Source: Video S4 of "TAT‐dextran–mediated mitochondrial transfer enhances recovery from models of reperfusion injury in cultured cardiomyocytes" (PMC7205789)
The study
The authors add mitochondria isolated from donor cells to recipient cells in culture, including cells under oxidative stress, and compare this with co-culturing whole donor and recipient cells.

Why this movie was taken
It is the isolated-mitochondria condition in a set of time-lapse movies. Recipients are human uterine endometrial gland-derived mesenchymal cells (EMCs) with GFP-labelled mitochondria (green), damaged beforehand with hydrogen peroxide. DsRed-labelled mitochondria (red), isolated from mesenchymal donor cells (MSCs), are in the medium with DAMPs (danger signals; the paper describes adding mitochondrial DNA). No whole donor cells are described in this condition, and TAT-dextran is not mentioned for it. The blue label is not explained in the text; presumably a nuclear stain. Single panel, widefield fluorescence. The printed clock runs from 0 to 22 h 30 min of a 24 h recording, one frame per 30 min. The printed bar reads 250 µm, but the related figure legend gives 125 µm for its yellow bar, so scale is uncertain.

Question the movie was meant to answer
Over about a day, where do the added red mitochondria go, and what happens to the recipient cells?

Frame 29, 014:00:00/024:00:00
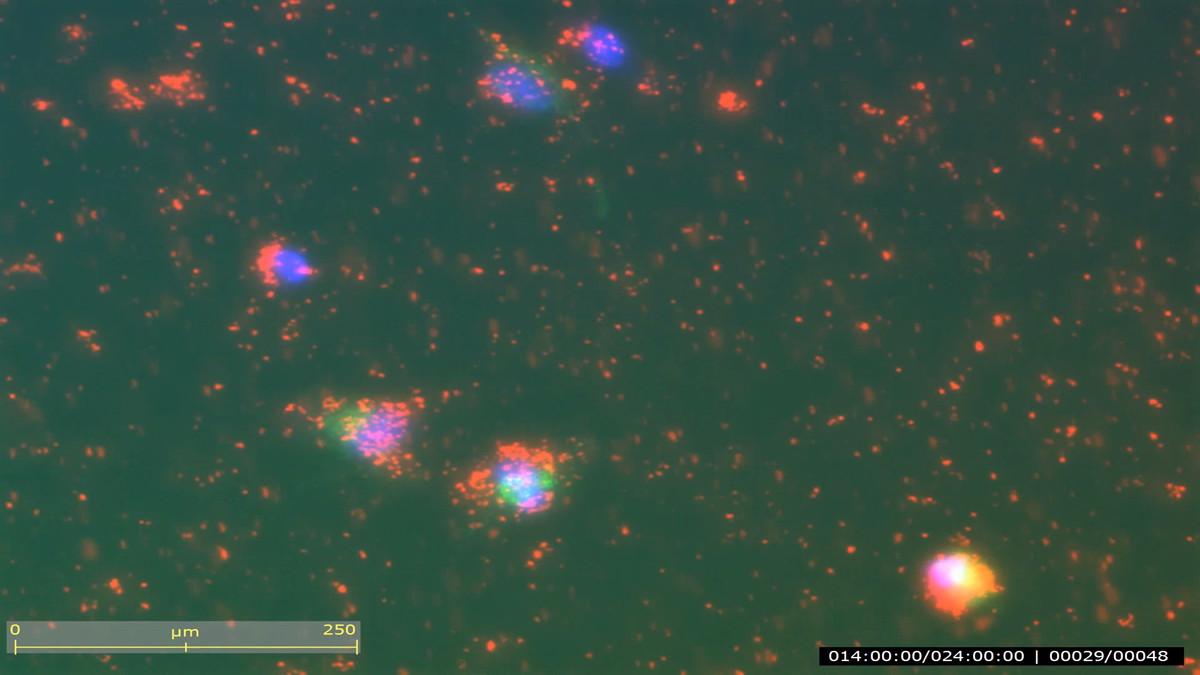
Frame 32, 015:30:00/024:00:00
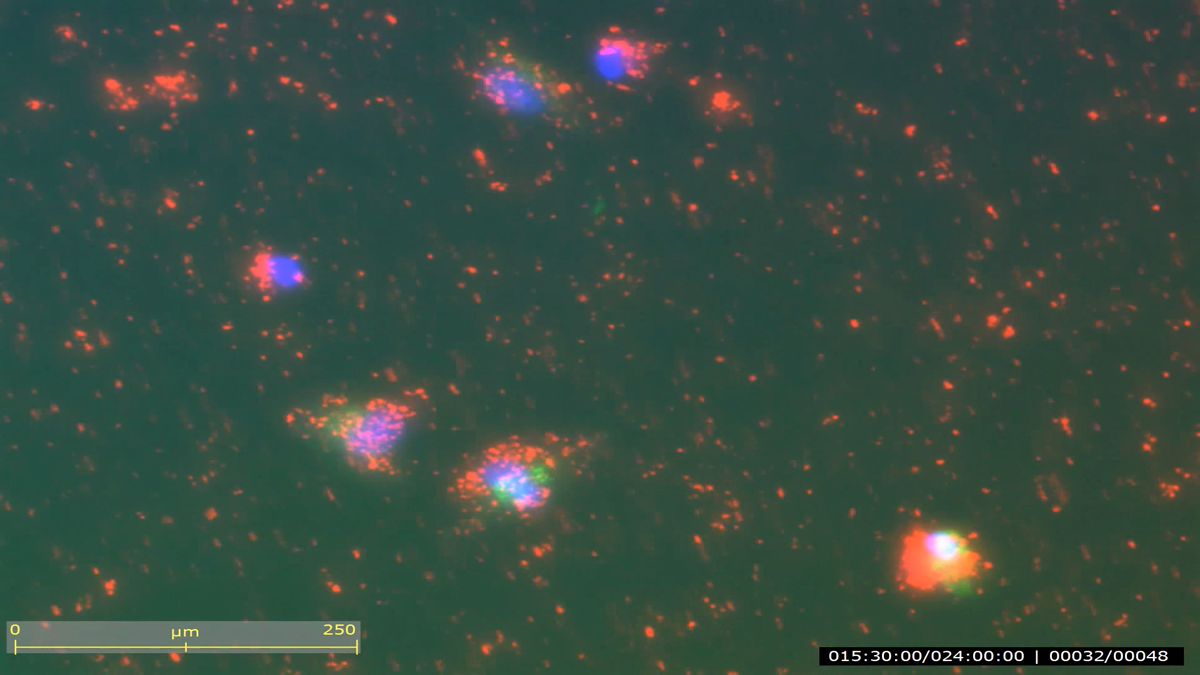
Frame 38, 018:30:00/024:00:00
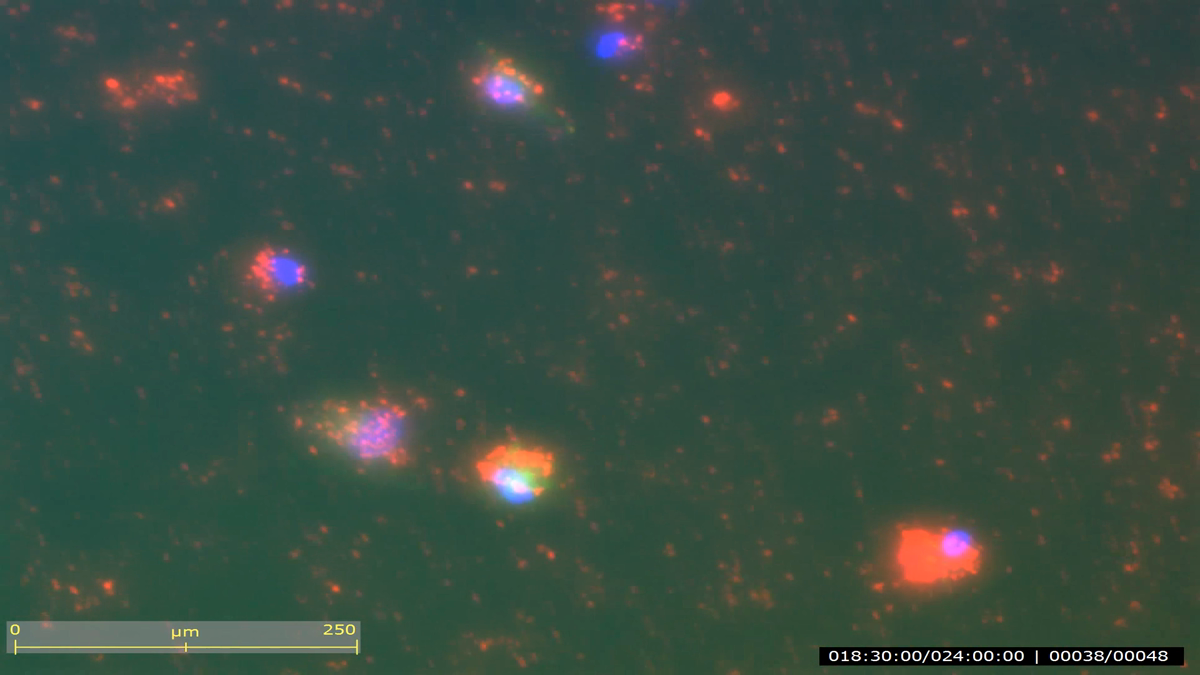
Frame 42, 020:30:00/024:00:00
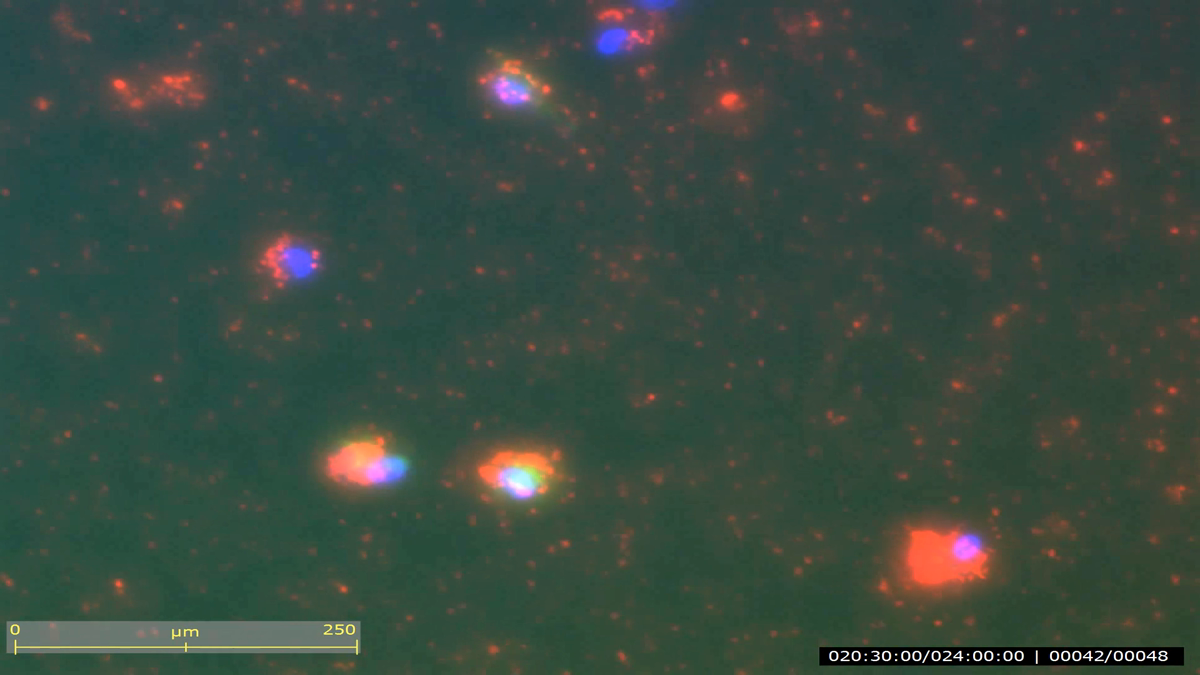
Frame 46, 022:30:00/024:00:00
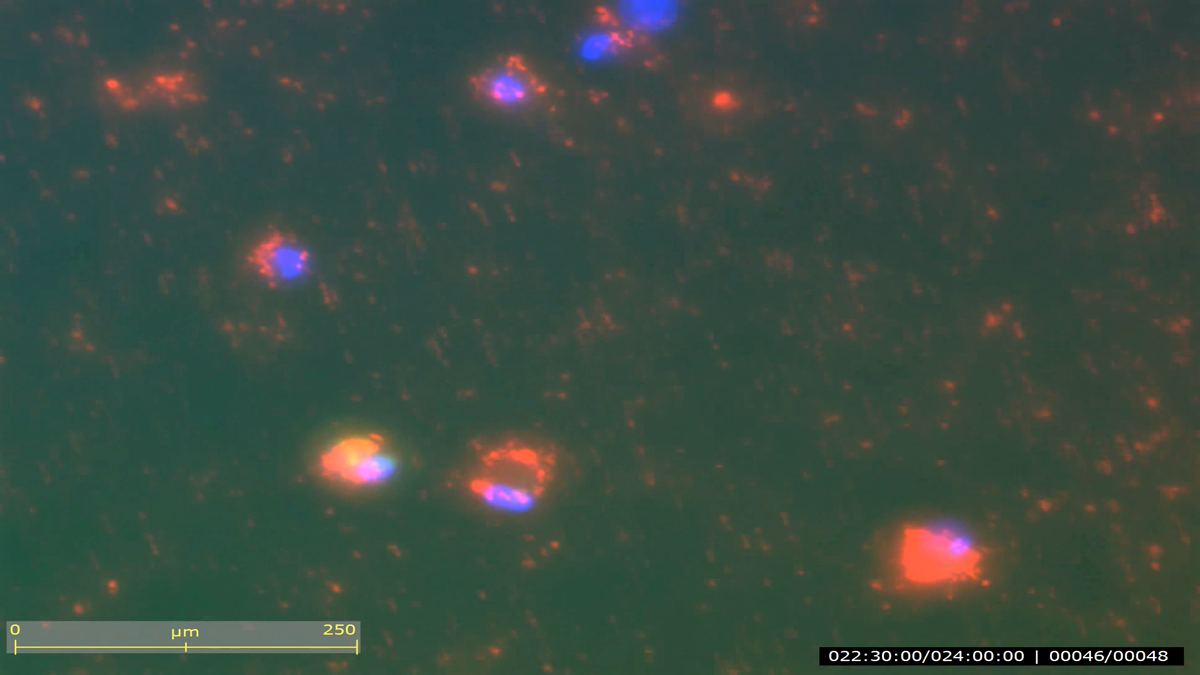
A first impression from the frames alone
After GFP loss one DsRed load opens into a hollow ring while another stays a solid mass. Seen: in the central cell the packed DsRed opens between frames 43 and 44 into a ring of puncta around a nearly empty interior. Its nucleus becomes a flattened bar at one edge as GFP vanishes, and the form then holds to frame 46. The lower-right cell, at the same nominal stage from frame 37, keeps a dense, almost featureless, angular DsRed block. Inference: the central cell swelled and ruptured with its load held at the cortex or surface, or pushed outward by a large vacuole. The lower-right cell did not swell, or its load was internal or cross-linked. The pair suggests two terminal routes or two load locations, which bears on whether these mitochondria were inside the cells.

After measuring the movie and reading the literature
Dying cell's borrowed mitochondria spread into a rim
In one cell of the three that lost their own green mitochondrial signal, the rim of added red mitochondria it already carried widened by about 14% as its nucleus flattened against one side; the "solid" red mass of a neighbour cannot be contrasted with it because that mass is overexposed.

What cannot be tested comes first. This movie has no membrane dye, impermeant DNA dye, phase channel or z-stack, and its lower-right red mass is clipped. Rupture, and whether the load lay inside or outside the cells, therefore remain inference.

Peroxide-damaged recipients gather added red mitochondria and round up. Three of them lose their green mitochondrial signal. In one of those three, the central cell, the first reader saw the load open into a ring, while a second stayed solid.

The central event is real. Between frames 43 and 44 green falls from 237 to 119, the red mass widens from 66.6 to 75.6 px, and the nucleus changes from 39x24 to 47x20 px at constant area and moves to the edge. The spread partly relaxes to 72.0 px by frame 46. The mass had measured 71.0 px before rounding. A small focus or tilt change is unlikely but not excluded.

Two details need correction. Red alone already shows a rim with a dimmer centre at frames 38 to 43, so the load widened rather than turned from solid to hollow. And the interior is not empty: red is about 150 over a background of 53.

The ring-versus-solid contrast does not stand as evidence. The lower-right core is clipped at 254.9±0.7. About 1.6-fold gain makes the central ring look nearly filled, and the paper's Figure 4I shows both cells as filled masses. Against this, halo brightness gave no sign of a larger load in the lower-right cell, so a truly fuller interior there remains possible. The top cell showed no change at its GFP loss but read 15% larger one frame later, then fragmented, so its lack of spread is not firm.

The best explanation is late necrotic swelling. In the three other movies at least five dying cells, judged by eye, swell or balloon with nucleus and granules to one side, without isolated mitochondria. Swelling, fluid bubbles and late permeabilisation are known features of oncosis. A large vacuole, as in methuosis, is a rival, but none is seen growing before GFP loss.

The source paper, the nearest known work, reports this field as necroptosis-like death. What is left as new is a timing detail in one cell. Searches of titles and abstracts found no such ring. This is a minor case of a familiar death form. An unclipped z-stack with a membrane dye over many cells would settle it.

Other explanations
(1) Two genuine load locations, surface/cortical versus internal (about 15%). For: rim puncta persist after GFP loss. Against: a perinuclear or vesicular load would look the same. Untested: no z data, lower-right clipped.
(2) Large vacuole pushing the load outward, methuosis-like (about 12%). For: rounded red-poor interior with a flattened edge nucleus; uptake in this cell type was attributed to macropinocytosis. Against: no vacuole growth seen at frames 38-43, and the change coincides with GFP loss. Not excluded at 30-min sampling.
(3) Focus, tilt or settling of this cell (about 15%). For: widefield; nuclear aspect changed at constant area, which a tilt also gives; debris sharpness fell slightly at 43→44. Against: same frame as GFP loss; lower-right sharpness steady.
(4) Lower-right cell swelled earlier (about 30%, compatible with the main view). For: red area rose 4110→5735 px between frames 29 and 35 with GFP present. Against: at R>200 the rise is smaller (2945→3599), so part is glow.

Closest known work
Nearest: PMC7205789 (source, opened): same field and same death, called necroptosis-like. Left as new: only the timing detail in 1 cell, that the red rim widens and the nucleus flattens in the frame where GFP is lost.
PMC4190914 (opened by passages): same group and EMC recipients; co-incubated DsRed mitochondria engulfed within 1-2 h, then perinuclear; no death-stage redistribution in the passages read.
PMC11393741 (oncosis review, opened by passages): swelling, bubbles mainly liquid and rarely containing organelles, late permeabilisation; same general morphology, no exogenous mitochondria.
PMC4329815 (methuosis review, opened by passages): vacuolisation with membrane rupture; a rival.
PMC6551822: only title/abstract passage returned.
PMC5634993, PMC4868981: abstracts only, uptake mechanism.

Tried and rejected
Reading the lower-right interior through green bleed-through: flat (sd 2.6-5.3), probably clipped before merging, uninformative. Halo brightness as a proxy for unclipped load: no clear excess in the lower-right cell before collapse, and the central halo was equal or brighter after it (76 vs 70 at frame 46), which weakens the idea that load alone explains the contrast. Debris registration for drift: unreliable. Post-collapse hull in a check fragments the ring; a check hull used instead. Fig 4I could not be read as a file, so that comparison is by eye. Searches found no paper describing such a ring, but they match only titles and abstracts.

